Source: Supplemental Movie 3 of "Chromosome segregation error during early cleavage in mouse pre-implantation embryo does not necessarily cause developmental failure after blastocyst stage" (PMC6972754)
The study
The authors make mouse embryos by in vitro fertilization, film chromosomes through the early cleavage divisions, and relate segregation errors to later development and to ploidy. For the main imaging they use ICR strain embryos; the strain is not restated for this movie.

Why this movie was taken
It shows the first mitosis of the embryos whose two blastomeres were then separated and examined by single-cell genome sequencing. Zygotes were injected at the pronuclear stage with mRNA for histone H2B-mCherry, which labels chromatin (red), and imaged in three dimensions by confocal microscopy. There are twelve panels in a 4 × 3 grid, apparently one embryo each. The printed label is the authors' score for segregation error, from 1 (normal) to 4 (most severe): three panels are Severity 1, one is 2, one is 3 and seven are 4. No clock or scale bar is visible in the frames supplied; the frame interval is not stated.

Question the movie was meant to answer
How do the chromosomes behave during the first division in each embryo, and how does this differ between severity scores?

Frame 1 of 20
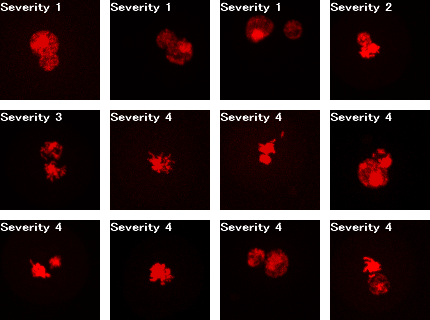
Each panel shows a mouse zygote entering its first mitosis, reported by H2B-mCherry on chromatin; the spindle is unlabelled. After fertilization, egg and sperm each contribute 20 chromosomes, which replicate in separate pronuclei. In normal zygotes the pronuclei meet, the chromosomes condense and the envelopes break down. Other work shows that mouse zygotes lack centrioles and first build a spindle around each parental genome; the two then align, so that sister chromatids separate in parallel into two blastomeres (PMC8563290). The movie asks where this fails, with sequencing of the separated blastomeres to show what each inherited.

The embryos are at or near mitotic entry, but not in step. All three Severity 1 zygotes and one Severity 4 zygote still hold two rounded, mottled pronuclei, touching or apart. A second Severity 4 zygote has one large round pronucleus beside a smaller, more compact set. The other seven have begun envelope breakdown, because unbound H2B-mCherry already faintly fills their cytoplasm. Two of these Severity 4 embryos have a single cluster with protruding chromosome arms, while the Severity 3 embryo and some Severity 4 embryos keep two chromatin groups, probably the parental sets not yet joined. One set condenses ahead of the other in Severity 2, 3 and 4 embryos alike. One Severity 4 embryo has a small bright fragment away from its main masses but inside the egg; a fainter body at the egg edge is likelier to be its polar body, so the fragment is probably a stray chromosome. No segregation has begun, so the scores cannot yet be explained.

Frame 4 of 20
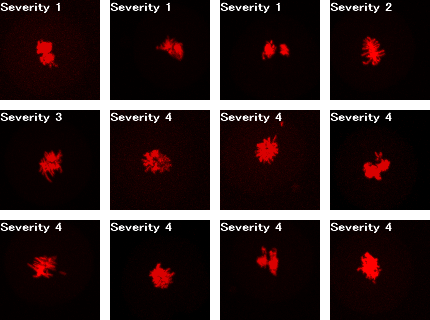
The zygotes have moved from pronuclei into prometaphase, and the two chromatin groups are being gathered together. Envelopes break down at frames 2–3 in all three Severity 1 embryos and in the two Severity 4 embryos that were still pronuclear: chromosomes compact as unbound H2B-mCherry escapes and faintly fills the cytoplasm. In the Severity 1 zygote with separate pronuclei, the two shrinking groups approach each other and move together through the cytoplasm, but remain apart. In other mouse zygotes this merging needs microtubules, while F-actin places it at the egg centre (PMC4725770); neither is labelled here.

The Severity 2 and 3 embryos and several Severity 4 embryos now have one joint array. Severity 2 chromosomes form an elongated band with arms projecting sideways, suggesting an early metaphase plate; radial rosettes in some Severity 4 embryos may be similar arrays seen end-on. One Severity 4 pronucleus that lagged in condensation caught up and merged, so that asynchrony was transient.

Two Severity 4 embryos have chromatin outside the main array: the persistent distant fragment, and a faint piece beside a newly merged group. Another remains lobed. No sister separation is visible, and two groups persist in Severity 1 too, so delayed joining alone does not predict error.

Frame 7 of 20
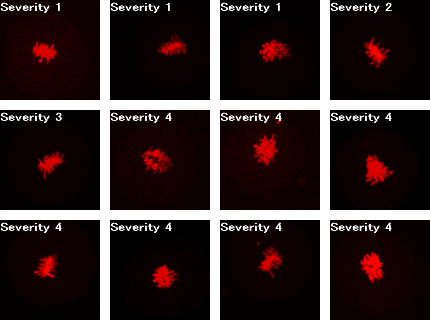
The zygotes complete congression: the parental chromosome sets, now free of their envelopes, are being gathered onto what is probably a shared spindle. In the Severity 1 embryo whose groups were still apart, the two sets join end to end at frame 5 and then spread into one broader array, as expected if chromosomes from both sets are now sharing a plate seen obliquely. The paired groups in a Severity 4 embryo also merge, so late joining is compatible with either outcome.

Several embryos, including the Severity 2 and 3 ones, now hold narrow bands with arms projecting sideways, as expected of metaphase plates seen edge-on. The persistent ring in one Severity 4 embryo fits a plate seen end-on, with chromosomes around the spindle axis.

Stragglers are mostly recovered. The faint piece is no longer separate, and a small V-shaped chromosome outside the lobed Severity 4 group is incorporated, probably by kinetochore capture. The distant fragment stays out near the egg edge, and from frame 6 a small one lies beside the recently merged Severity 4 array. This second piece is well inside the egg, and a separate faint body outside it fits a polar body, so it is probably a chromosome that failed to congress. Sisters have not separated, and most high-severity arrays still resemble normal ones.

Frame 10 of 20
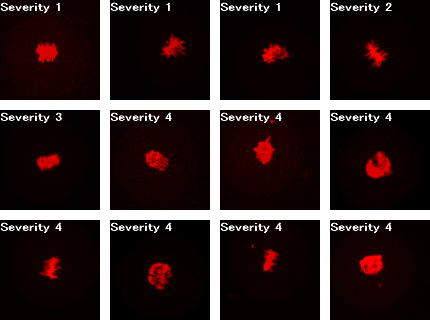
Chromosome alignment is giving way to what is probably the metaphase-anaphase transition in the fastest embryos. The Severity 3 plate keeps its projecting arms until the last step, then abruptly becomes a thicker, smooth-edged bar. This would fit cohesin cleavage by separase and sisters just starting to part, although no gap is visible; tighter metaphase packing is the alternative. One Severity 1 array and several Severity 4 arrays also draw in and shrink at this step, so tightening is not specific to a severity score.

Three Severity 4 arrays instead change just as quickly into rings or crescents with a hollow centre. They may be early anaphase sets just parting and seen obliquely, or plates that have tilted end-on. A ring is therefore not itself an error. The older Severity 4 ring closes into a compact disc.

Severity 1 and 2 chromosomes remain in single arrays with no visible sister separation. In one Severity 4 embryo an arm stays extended as its neighbours draw in, perhaps a poorly aligned chromosome. Both earlier fragments remain outside, and a new one appears inside the egg beside one of the newly opened rings, either a displaced chromosome or chromatin newly in view. Three Severity 4 embryos thus approach anaphase with chromatin outside the plate.

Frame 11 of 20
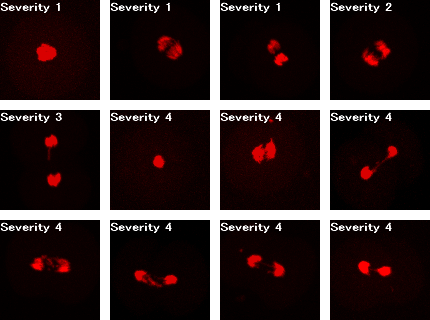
Anaphase has begun in most embryos: sisters have lost cohesion and are moving to opposite poles, and the first segregation errors appear. In the Severity 3 embryo the sister sets are already far apart, supporting the earlier reading of anaphase onset, but one trails a thin chromatin strand toward its partner. The faint cytoplasmic signal shows that embryo and several Severity 4 embryos already pinching into two.

Five Severity 4 embryos show chromatin between separating sets: scattered pieces in one, a thick curved strand in another and thinner strands in three. Discrete pieces suggest lagging chromosomes, often caused by merotelic attachment (one kinetochore held by both poles); continuous strands suggest bridges of entangled, under-replicated or fused DNA. The thick strand bows away from a cleft cutting in from one side. Another Severity 4 embryo has only just parted, with its sets still touching.

Two Severity 1 embryos and the Severity 2 embryo are in earlier anaphase, so their lingering contacts may simply be chromosome arms still separating. The third Severity 1 embryo is only now drawing its edge-on plate into a smooth bar, so it is probably slightly later. The last Severity 4 embryo shrinks from a disc to a single small mass about the size of one daughter set elsewhere, as expected if two sister sets now overlap end-on.

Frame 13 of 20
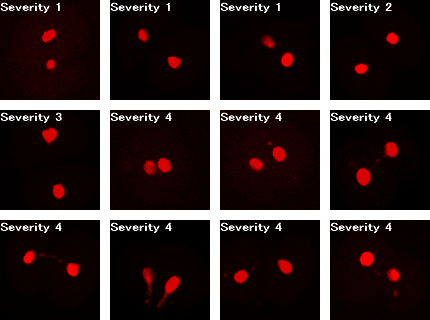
The embryos finish anaphase and divide: sister sets reach opposite poles and become smooth and rounded, fitting chromosome compaction followed by nuclear reassembly, while faint cytoplasmic H2B-mCherry outlines two blastomeres in most panels. The Severity 1 and 2 sets part without persistent chromatin between them, so their earlier contacts were probably just separating arms. The Severity 3 strand shortens into one daughter set, leaving only a small point: late, but apparently recovered.

Five Severity 4 embryos do not clear the midzone. In one, the thick curved strand has parted by frame 12 into two long tails, one on each set. The one-sided cleft has not visibly reached the gap by then, so stretching by the separating sets is likelier than cutting by the furrow, though the projected view could mislead. In the other four, strands thin into threads or detached pieces that the new nuclei have not gathered in. Such pieces could become micronuclei and leave the blastomeres with unequal DNA.

The pieces that never joined a plate are being shared out too. Two come to lie beside a daughter set, one clearly inside a blastomere, while the distant fragment moves in from the egg edge toward another. In the remaining Severity 4 embryo the sets still nearly overlap, probably viewed close to the spindle axis, which could hide errors.

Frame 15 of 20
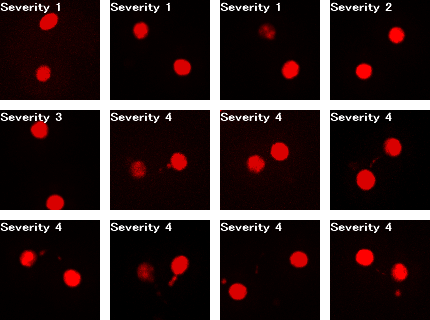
The daughter nuclei are re-forming: compact telophase chromatin swells into larger, mostly round masses, as expected when new envelopes import protein and chromatin decondenses. The faint cytoplasmic signal drains away as the nuclei brighten, fitting re-import of unbound H2B-mCherry. This happens at every severity, so missegregation does not visibly block mitotic exit. The Severity 1 and 2 pairs stay clean, and the Severity 3 point is absorbed as its nucleus rounds up, supporting recovery of that late strand.

As the nearly overlapping Severity 4 pair moves apart, pieces appear between them, one close to a nucleus; the viewing angle had probably hidden this error. Elsewhere a thread resolves into two separate pieces, one beside a nucleus and one left in between. The torn bridge leaves chromatin on both sides: one tail shortens into a beaded stub, while the other breaks into faint beads that are left behind as its nucleus rounds. The remaining midzone pieces stay outside the nuclei, making micronuclei likely, though no envelope is labelled.

Of the outlying fragments, one reaches a nucleus and disappears, through incorporation or overlap, while two others round up and enlarge beside a nucleus, as a chromosome in its own small envelope would. Dim nuclei may reflect depth rather than less DNA.

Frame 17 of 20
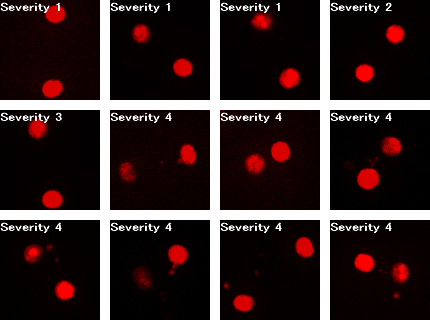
The daughter nuclei are entering interphase, so what was left outside them is becoming a lasting difference between embryos. Several nuclei swell further, and some, including one in a Severity 1 embryo, turn mottled, which fits chromatin decondensing around nucleolar precursor bodies. Sister nuclei move farther apart in some Severity 1 and 4 embryos, perhaps as each is centred in its blastomere. The Severity 1–3 pairs remain clean.

Stranded chromatin in Severity 4 embryos mostly persists, but gathers into rounder dots. In one, two midzone pieces become discrete spots, as expected if each is being enclosed as a micronucleus. The torn-bridge stub thins at its neck into small beads and may pinch off, and the faint beads from the opposite tail also remain. In the formerly overlapping pair, the nearer piece now lies against its nucleus, either fusing or just touching it, while the distant one stays behind. Two embryos keep the rounded outlying fragments that appeared before anaphase. Both stay in the neighbourhood of one nucleus as it moves and remain about as large as after their earlier swelling, so micronuclei are likelier than polar-body chromatin.

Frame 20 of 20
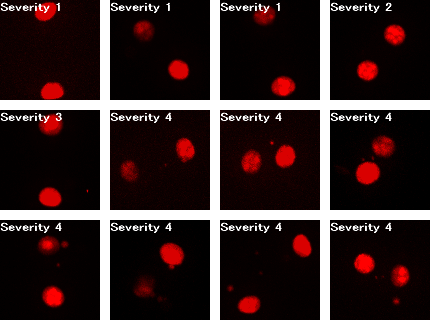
The two-cell nuclei settle into interphase, and segregation errors now persist as chromatin outside the main nuclei. Nuclei continue to enlarge, and both Severity 2 nuclei become mottled, as expected when chromatin decondenses around nucleolar precursor bodies.

In one Severity 4 embryo, a dot emerges beside the brighter nucleus and separates from it. This is probably the outlying fragment that vanished earlier, so overlap is now likelier than incorporation. In another, a rounded piece keeps pace with its moving nucleus and swells as it goes, suggesting a micronucleus in the same blastomere, while a smaller one lags behind. The torn-bridge stub shortens to one bead against its nucleus, so pinching off looks less likely on that side; on the other side, faint detached beads persist. Two dots stay between the nuclei of a further embryo where a thread once ran.

Severity 1 and 2 pairs remain clean. A speck beside the Severity 3 pair appears only in the last frame, too briefly to call stranded chromatin. All seven Severity 4 embryos retain extranuclear chromatin, but only sequencing can show which pieces are missegregated chromosomes and which blastomere gained or lost DNA.

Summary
The mouse zygote must bring two separate parental genomes into one division and give each blastomere one copy of every chromosome. H2B-mCherry reports chromatin; its unbound fraction faintly fills the cytoplasm after envelope breakdown, so it also dates that event and outlines the cells. The spindle is unlabelled and times are frame numbers. At frame 1 seven embryos are already past the start of envelope breakdown; the other five follow at frames 2–3. By frame 7 the parental sets have gathered into single arrays, several resembling metaphase plates. Compact bars and open rings at frame 10 probably mark anaphase onset in the fastest embryos. All twelve separate their sisters by frame 12, with chromatin trailing between several pairs, and cleave at about frames 11–13. By frame 15 the daughter nuclei are round and enlarging, and mottling at frames 17–20 fits decondensing interphase chromatin. All seven Severity 4 embryos end with chromatin outside the main nuclei. They leave mitosis anyway, so these errors do not visibly block nuclear re-formation.

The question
Partly answered. Before anaphase the scores overlap: most arrays look similar at frame 7, and late joining occurs in both Severity 1 and 4. However, only Severity 4 embryos approach anaphase with a fragment outside the plate (three of seven at frame 10). Clear differences appear at frames 11–13. Severity 1 and 2 sets part cleanly. The Severity 3 strand lags, then joins its nucleus by frame 15. Six Severity 4 embryos show bridges, strands or pieces between sets, one only visible from frame 14, and remnants persist at frame 20. The seventh shows no clear bridge, but a fragment that stays off its plate from frame 1 and ends outside the nuclei. It lies inside the egg, apart from a fainter polar-body-like spot, so an uncongressed chromosome is the likelier reason for its score. Severities 2 and 3 have one embryo each, and Severity 2 is not distinguishable from 1 here. DNA gain or loss requires sequencing.

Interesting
1. Severe errors arise both from apparently aligned arrays and from plates with a fragment left outside (frames 7–11). Merotelic attachments, which the spindle checkpoint detects poorly, or entangled DNA could explain the first; the weak checkpoint reported in early mouse embryos (PMC10965688) could allow the second. I am fairly sure of the sequence, not the cause. Image kinetochores and microtubules live, then stain for centromeres and for the bridge proteins PICH and BLM.

2. Envelope breakdown to anaphase takes about 8–9 frames in all three Severity 1 embryos and two Severity 4 embryos, but at least 9–10 in the other seven (Severities 2, 3 and five of 4), which had begun before the movie. Because anaphase falls within about two frames in every panel, the panels were probably aligned on it. Error-prone embryos may therefore spend longer in mitosis, but two severe ones do not, the sample is small and one shared frame interval is assumed. Time this interval in many embryos and ask whether uncongressed chromosomes prolong it. Unequal condensation of the two parental sets looks a weaker predictor: it occurs at Severities 2 and 3, and in the paper's embryo that was born.

3. A thick bridge bows away from the cleavage furrow and parts into two tails by frame 12. One shortens to a bead against its nucleus by frame 20; the other leaves faint detached beads. The break may leave the blastomeres with reciprocal segmental gains and losses. The parting is clear, DNA breakage only probable. Stain γH2AX and match breakpoints between the sister blastomeres.

